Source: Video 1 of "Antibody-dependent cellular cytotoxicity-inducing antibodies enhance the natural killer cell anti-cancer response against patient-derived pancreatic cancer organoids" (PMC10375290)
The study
The authors culture tumour organoids grown from human pancreatic cancer patients and use live-cell imaging to test how they respond to natural killer (NK) cells from healthy donors, with or without antibodies against PD-L1 or HER2.

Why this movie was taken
It is the condition with organoids alone, without NK cells, for comparison with movies in which NK cells are added. Organoids of 100 µm diameter or less were labelled with CellTracker Red (red) and seeded on a basement membrane extract scaffold, with 10% extract in the medium. A caspase-3/7 dye (green) reports apoptosis. Colours are overlaid on brightfield. Single panel, IncuCyte S3, 10x, one image every 30 min for 24 h; the clock is printed at lower right. Scale bar 400 µm; field 1.40 x 1.15 mm. Which of the four patient cultures is shown is not stated; some grow as cystic structures, one as solid clusters.

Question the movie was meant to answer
How do the organoids' shape, size and caspase-3/7 signal behave over 24 h without NK cells?

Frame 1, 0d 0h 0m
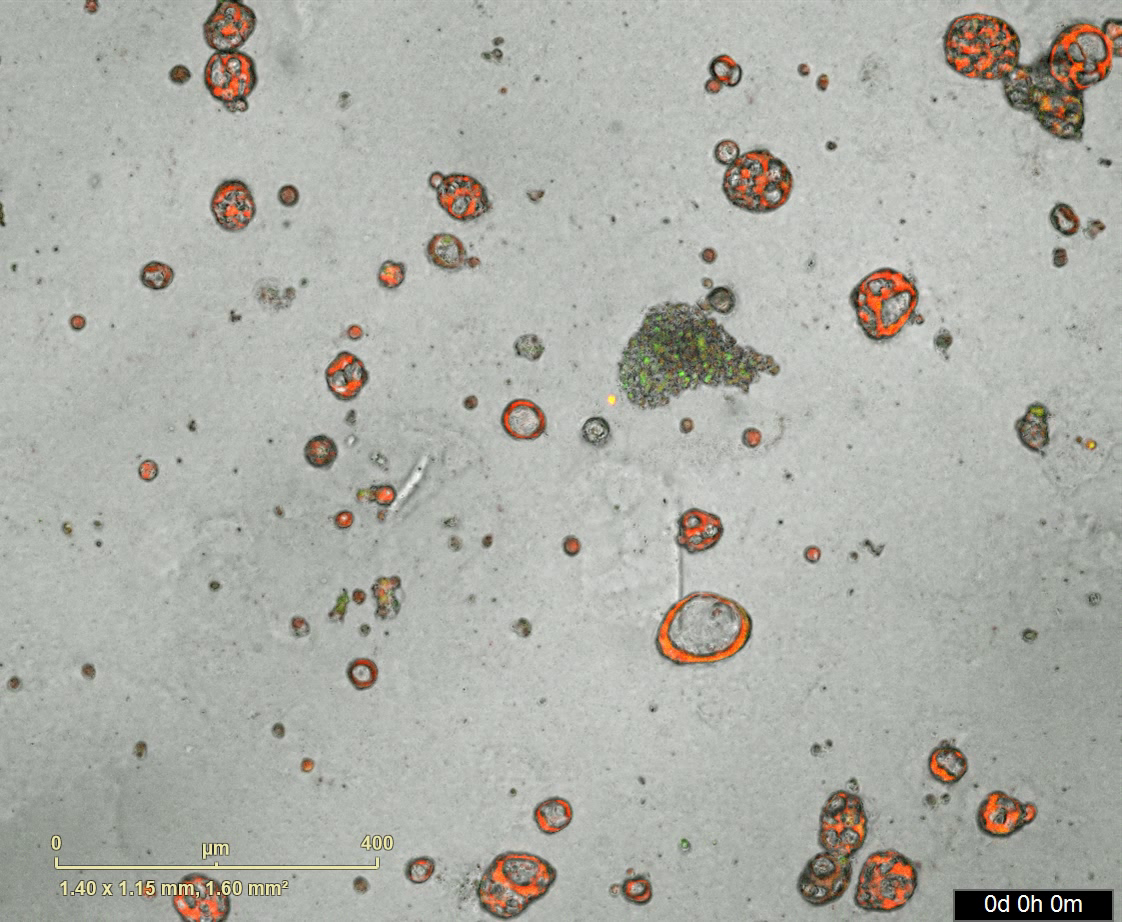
These are pancreatic cancer cells growing as organoids, in which the tumour epithelium rebuilds a duct-like wall around fluid-filled lumens. In such epithelia, polarised cells held together by junctions generally move ions and water inward, so a cyst's size reflects secretion and wall tightness as well as cell number. CellTracker is retained in the cytoplasm of cells with intact membranes. The caspase-3/7 dye fluoresces once executioner caspases cleave it, so it reports apoptosis. With no NK cells present, the movie asks how much growth, remodelling and death the organoids show by themselves, the baseline against which killing must be judged.

At the start most organoids look healthy: smooth, rounded and CellTracker-bright, with almost no caspase signal. This looks like one of the cystic cultures. Some organoids have a single lumen inside a continuous wall, the largest about 120 µm across, while many are divided by labelled cell partitions into several lumens, which might later merge. Single cells and small clusters lie between them.

Death is already present, but confined. A ragged, granular aggregate about 200 µm long carries scattered caspase-positive spots and little CellTracker, as do a few small fragments. These are probably cells damaged during dissociation and seeding, so they predate anything the movie will test.

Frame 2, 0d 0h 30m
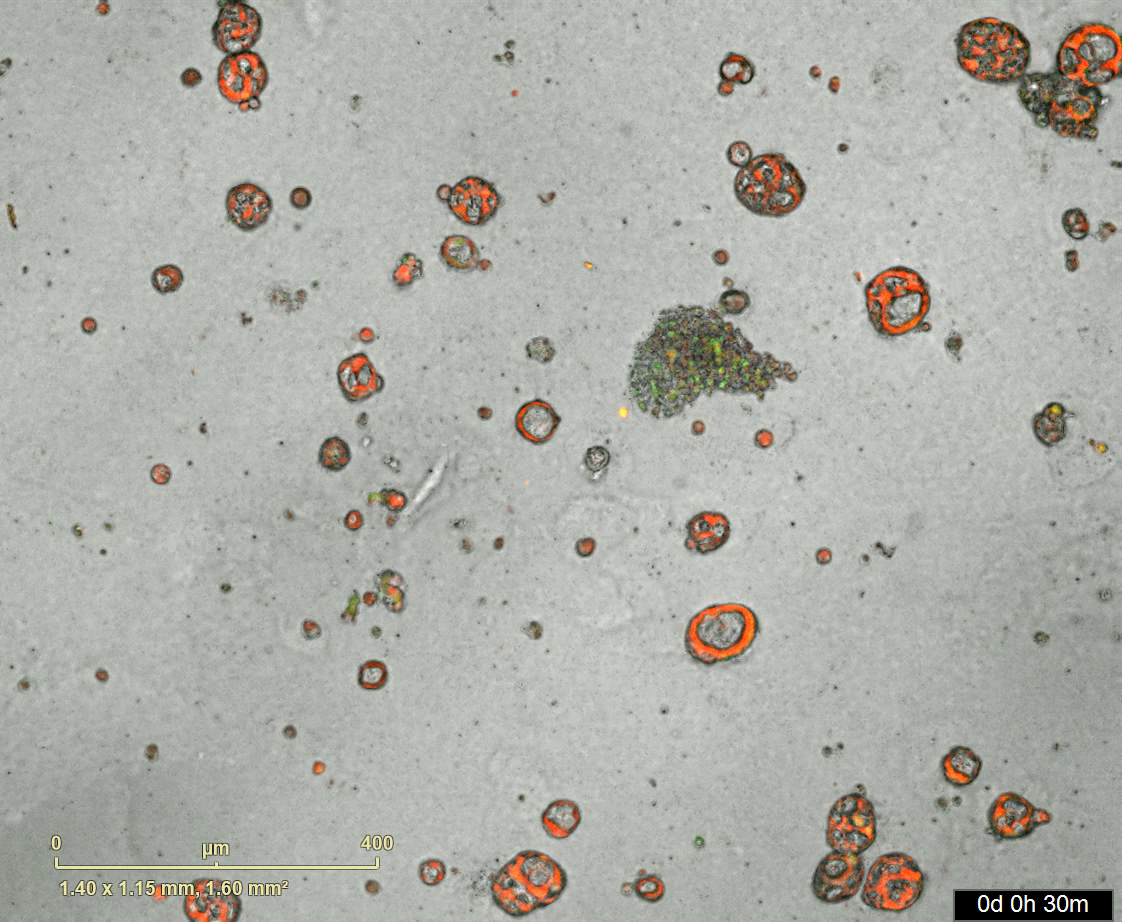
The largest cyst has partly deflated. In 30 minutes it shrinks from about 120 × 90 µm to about 94 × 80 µm, which would be a loss of nearly half its volume if it is roughly ellipsoidal. Its lumen narrows to about a third of its area while its CellTracker-bright wall thickens, as expected when a stretched epithelium relaxes and its cells become taller. This is too fast for cell loss, and the wall stays continuous without caspase signal, so luminal fluid probably escaped through a brief break or opened junctions, perhaps helped by actomyosin contraction. Other pancreas- and bile-duct-tumour-derived organoids also inflate, suddenly collapse and then expand again (PMC7903752), so it may refill. Shrinkage alone therefore cannot be counted as killing.

The ragged cluster wedged beneath the two large upper-right organoids, lobed from the start, keeps a few caspase-positive spots and shows no clear spread. Most other organoids keep their size and CellTracker label, and caspase signal remains concentrated in the ragged aggregate and fragments, with no clear spread into intact walls.

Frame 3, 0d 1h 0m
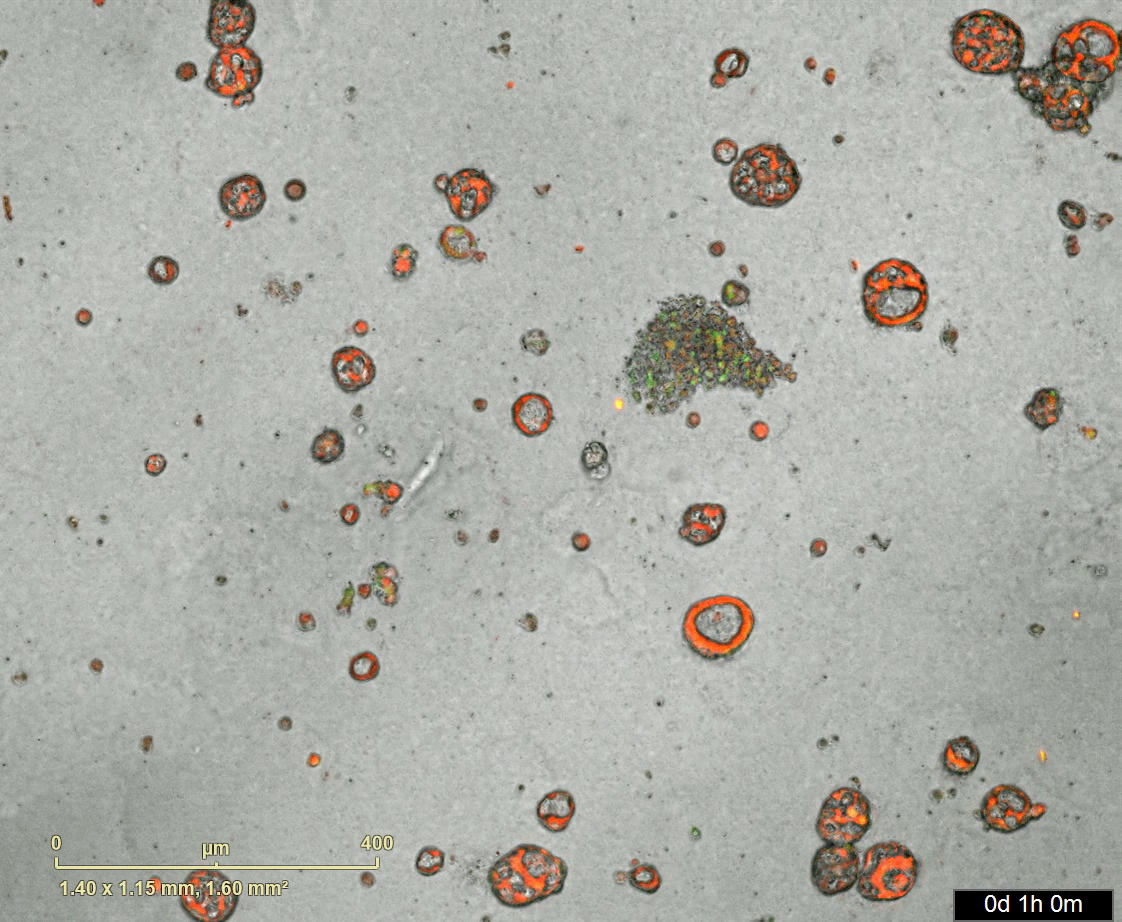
Several organoids appear to be turning as units. The two-compartment organoid beside the aggregate keeps its diameter, about 80 µm, but its large lumen moves from one side to the bottom and the CellTracker-bright partition swings with it. A small cell on its rim shifts the same way, favouring rotation over remodelling of the partition. Several other organoids also show a new internal pattern within a similar outline. Other epithelial spheres rotate when their cells crawl together on the surrounding matrix. These organoids may do the same, though passive rolling in the loose scaffold is possible. Changes in apparent lumen number therefore cannot yet be read as fusion.

The deflated cyst holds its size, about 90 × 75 µm, with a thick, intact wall. Its leak has probably resealed, but refilling is not evident.

Caspase activity now appears at the edge of a small rounded body touching the aggregate, suggesting new apoptosis in one or a few cells. The large organoids remain essentially caspase-negative.

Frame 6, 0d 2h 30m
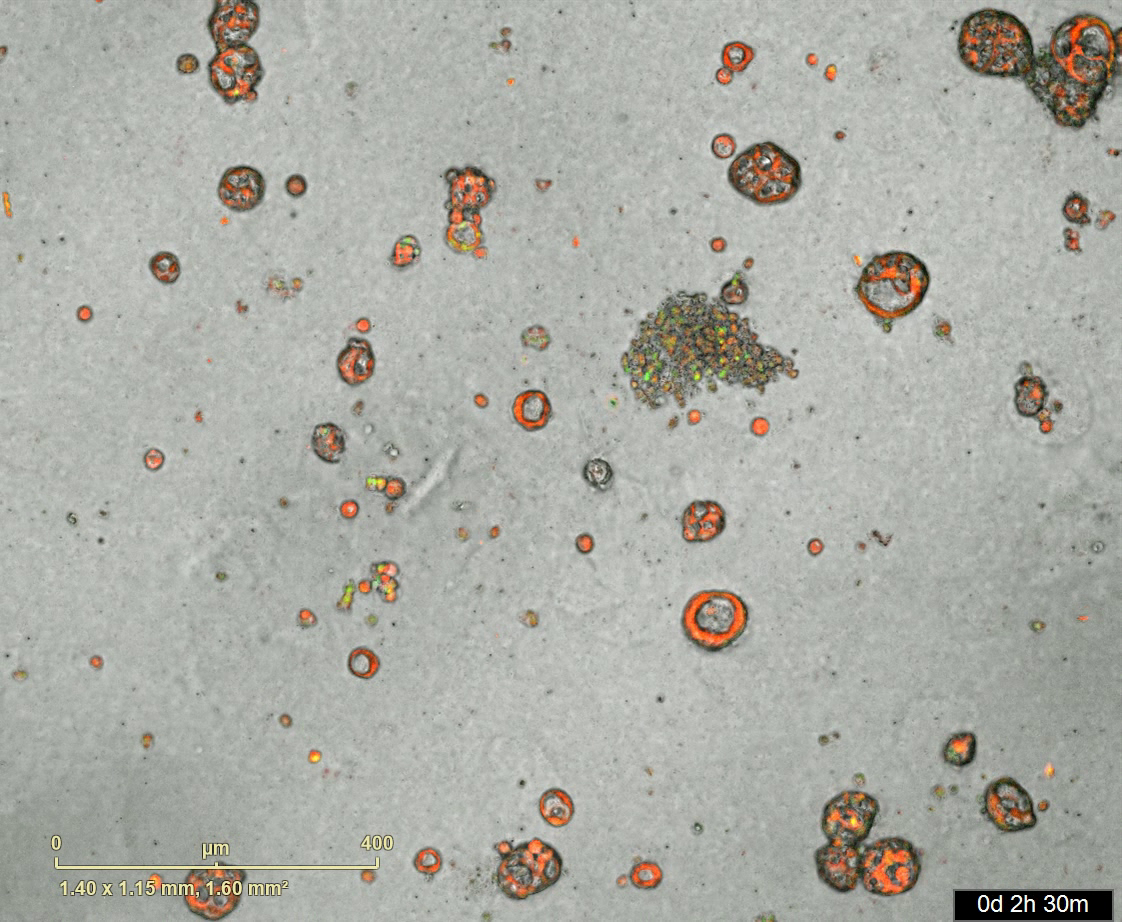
The organoids are changing shape mainly by redistributing fluid and rearranging their cells, while apoptosis starts in one small cyst. The deflated cyst has not refilled: it rounds up to about 84 × 80 µm while its lumen narrows and its CellTracker-bright wall thickens. A smaller single-lumen cyst below and left of the aggregate does the same, so lumen loss is not peculiar to one organoid. Slow leakage, reduced secretion or wall contraction would all fit.

The two-compartment organoid keeps turning until 2 h, its rim cell travelling the same way, then nearly stops.

Left of the aggregate, an organoid loses its smooth outline between 1 h 30 and 2 h, bulges into rounded cells and joins the cyst beneath it. Its own cells stay largely caspase-negative, suggesting loosened cohesion, but caspase-positive cells appear around the cyst's ring at 2 to 2 h 30, with the lumen still open.

The aggregate's caspase signal is strongest at about 2 h, and its rounded cells begin to look CellTracker-positive. On the body touching it, caspase signal moves to a protruding tip, probably a dying cell being extruded.

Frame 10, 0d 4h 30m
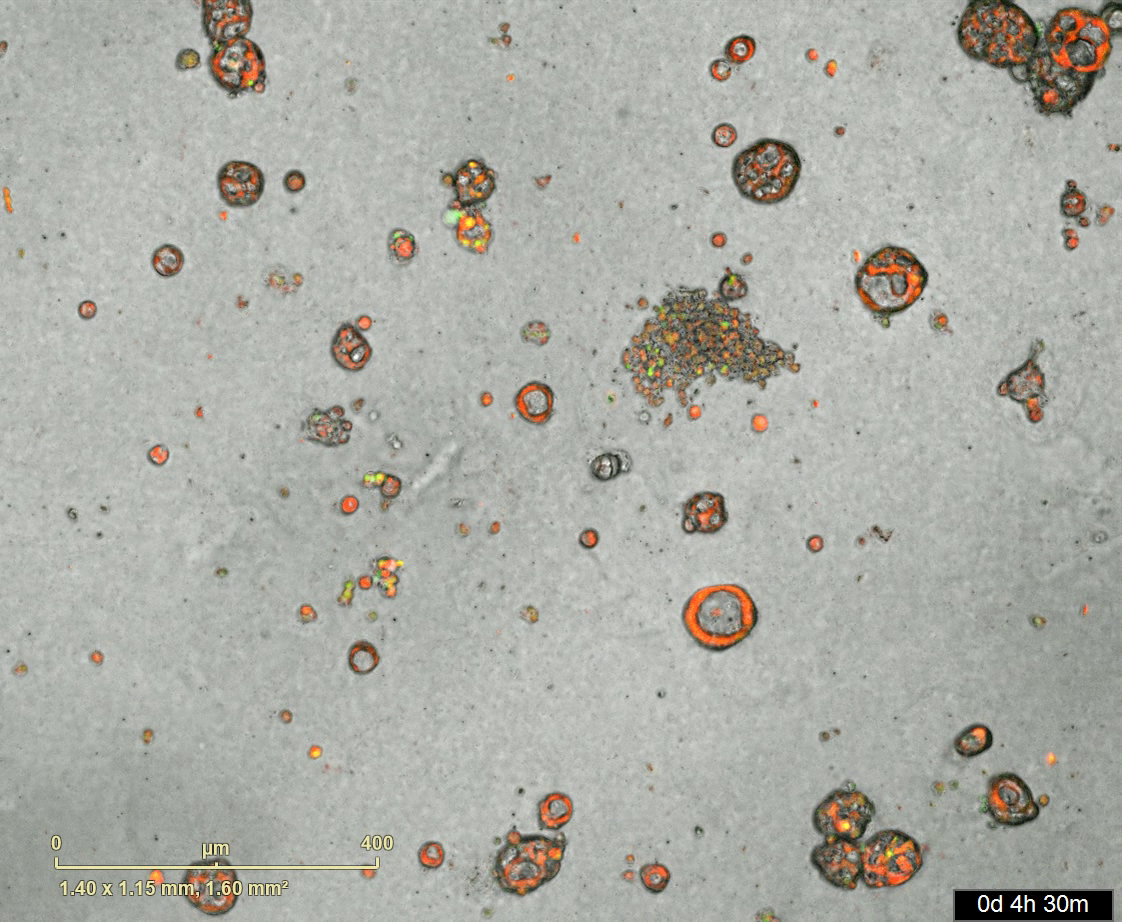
Fluid handling and survival are diverging between organoids. The deflated cyst now refills: from 3 h it grows to about 95 × 84 µm, its lumen widens and its wall thins while keeping CellTracker. Its caspase-negative epithelium has probably resealed and resumed inward fluid transport, so the earlier shrinkage was reversible, not death.

The cyst joined to the loosened organoid left of the aggregate fares worse. Its ring is now studded with caspase-positive cells around a narrower, still open lumen. A pale body swells beside it by 4 h and carries diffuse caspase signal at 4 h 30, as if a dying cell had ballooned. Its partner rounds up again but gains a few caspase-positive spots. This is apoptosis within an organoid, without NK cells.

Farther left, another organoid breaks into rounded lobes by 4 h with a small caspase-positive spot present from about 2 h 30, so cohesion and survival fail together. In the lower-right trio, the first caspase-positive patch shows in the right member at 4 h 30.

The two-compartment organoid turns on until 3 h 30, then swings partly back. To the right of it, a small cluster becomes three-pointed, probably by adhering and pulling on matrix. In the aggregate, caspase signal fades as CellTracker signal rises.

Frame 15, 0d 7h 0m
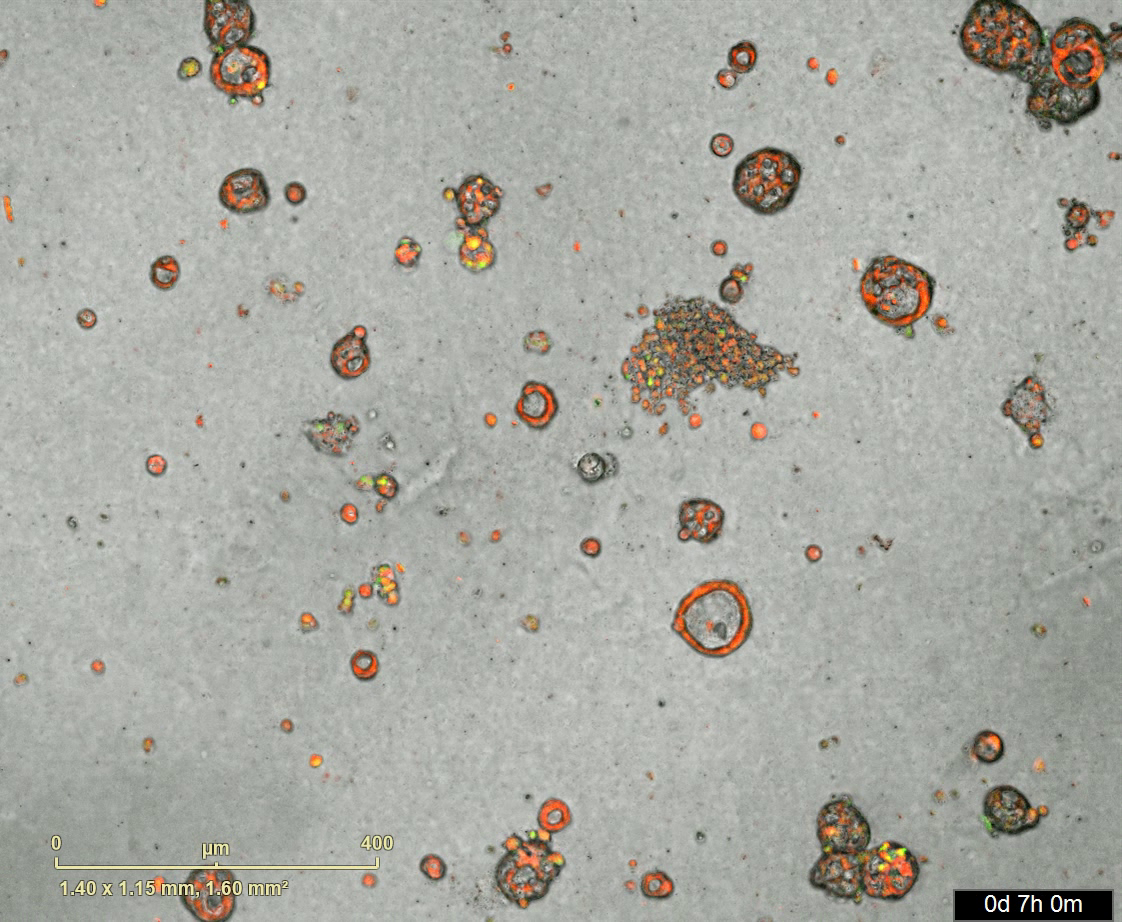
The organoids are separating into wall-intact cysts that inflate and others that lose cells to apoptosis. The refilling cyst grows to about 99 × 96 µm, its lumen widening as its CellTracker-bright wall thins. This fits continued inward fluid transport stretching a sealed epithelium. A pointed bulge on one side by 7 h may mark a weaker or tethered stretch of wall, and a dark, caspase-negative body now lies in or over its lumen.

The two-compartment organoid turns back against its first direction until about 6 h, then loses its clear partition. The lower organoid of the upper-left pair shows one broad lumen where several were visible. Lumens may be merging, but rotation could still hide partitions.

Elsewhere cells die. In the lower-right trio, the right member's patch grows into a clear caspase-positive cluster by 6 h, and the separate organoid to the trio's right darkens, with caspase signal at its edge. The fragmented organoid farther left gains more caspase signal. At the bottom centre, small CellTracker-bright cells that have sat outside the wall since about 1 h 30 to 2 h 30 start to turn caspase-positive from about 5 h, so they left the wall before caspase signal appeared. The aggregate's caspase signal falls to about a third of its peak.

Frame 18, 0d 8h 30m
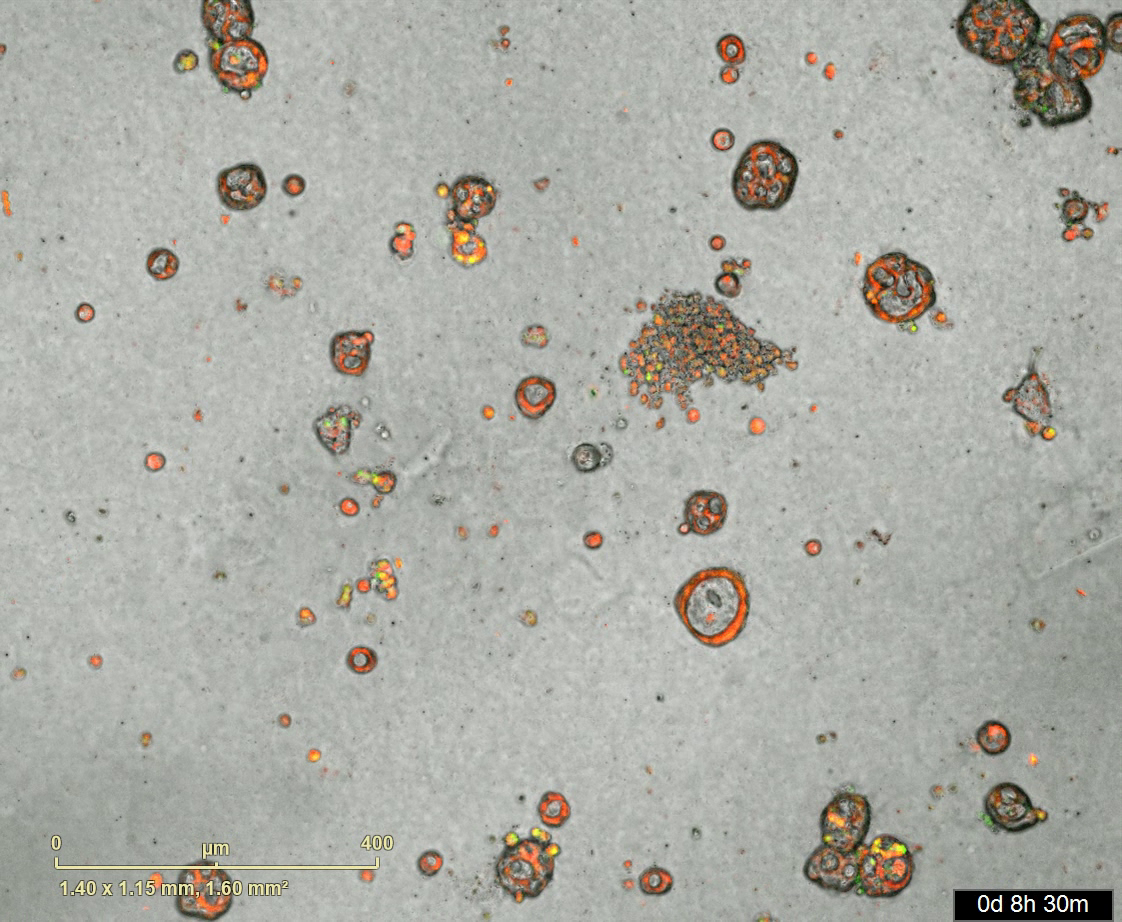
The organoids are containing apoptosis, with damaged epithelia largely holding together. In the lower-right trio, the caspase-positive cells lie along the affected organoid's rim while CellTracker-bright partitions persist inside. The large organoid at the bottom centre carries brighter caspase-positive bodies outside its edge. These are the same rim cells that were outside and caspase-negative hours earlier, so they probably lost their place in the wall first and died afterwards. In other epithelia, live cells are extruded and then die for want of attachment (PMC4337653, PMC9487093). The same order shows on the two-compartment organoid: the rim cell it carried round in the first 2 h becomes strongly caspase-positive by 7 h 30.

The organoid to the trio's right is rounded, with visible lumens. The two-compartment organoid shows several partitions once more, so its lumens had probably not merged; turning could have hidden the walls.

The refilling cyst stops enlarging, at about 98 × 95 µm. Its pointed bulge smooths out and its wall thickens slightly, suggesting that wall tension or leakage now balances fluid entry.

The three-pointed cluster narrows again and extends a thin process, which favours adherent cells contracting against matrix over continued spreading.

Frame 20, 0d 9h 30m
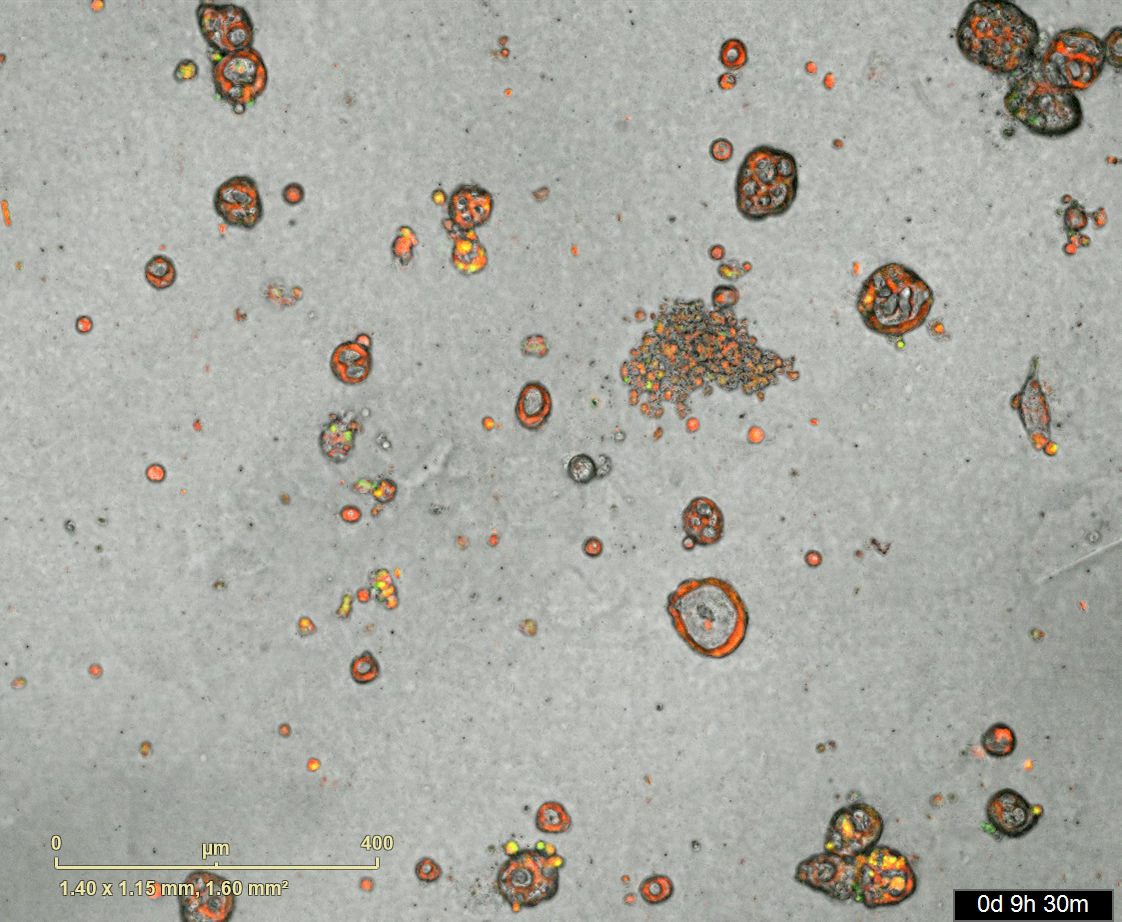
Apoptosis persists within one organoid while its neighbours remodel around it. In the lower-right trio, the caspase-positive cells stay along the right member's upper rim, and a few more spots appear deeper in it by 9 h. Signal rises only a little, so a few more cells are probably dying, though turning could bring hidden ones into view. The upper member rounds up, with some caspase signal at its edge, while the left one becomes more pointed, as if pulled.

At the bottom centre, caspase-positive bodies increase on the outer edge while the central lumen becomes rounder and clearer, consistent with a surviving epithelium.

The large cyst enlarges again, by about a tenth in outline and more in its lumen, as its pointed bulge returns at 9 h. Fluid entry has probably resumed, with a weaker or tethered stretch of wall giving way first.

The two-compartment organoid turns again in its first direction, and a caspase-positive patch shows in its wall. The three-pointed cluster draws into a spindle, consistent with adherent cells aligning and contracting along one axis. The rounded CellTracker-bright cell beside its tip is partly caspase-positive.

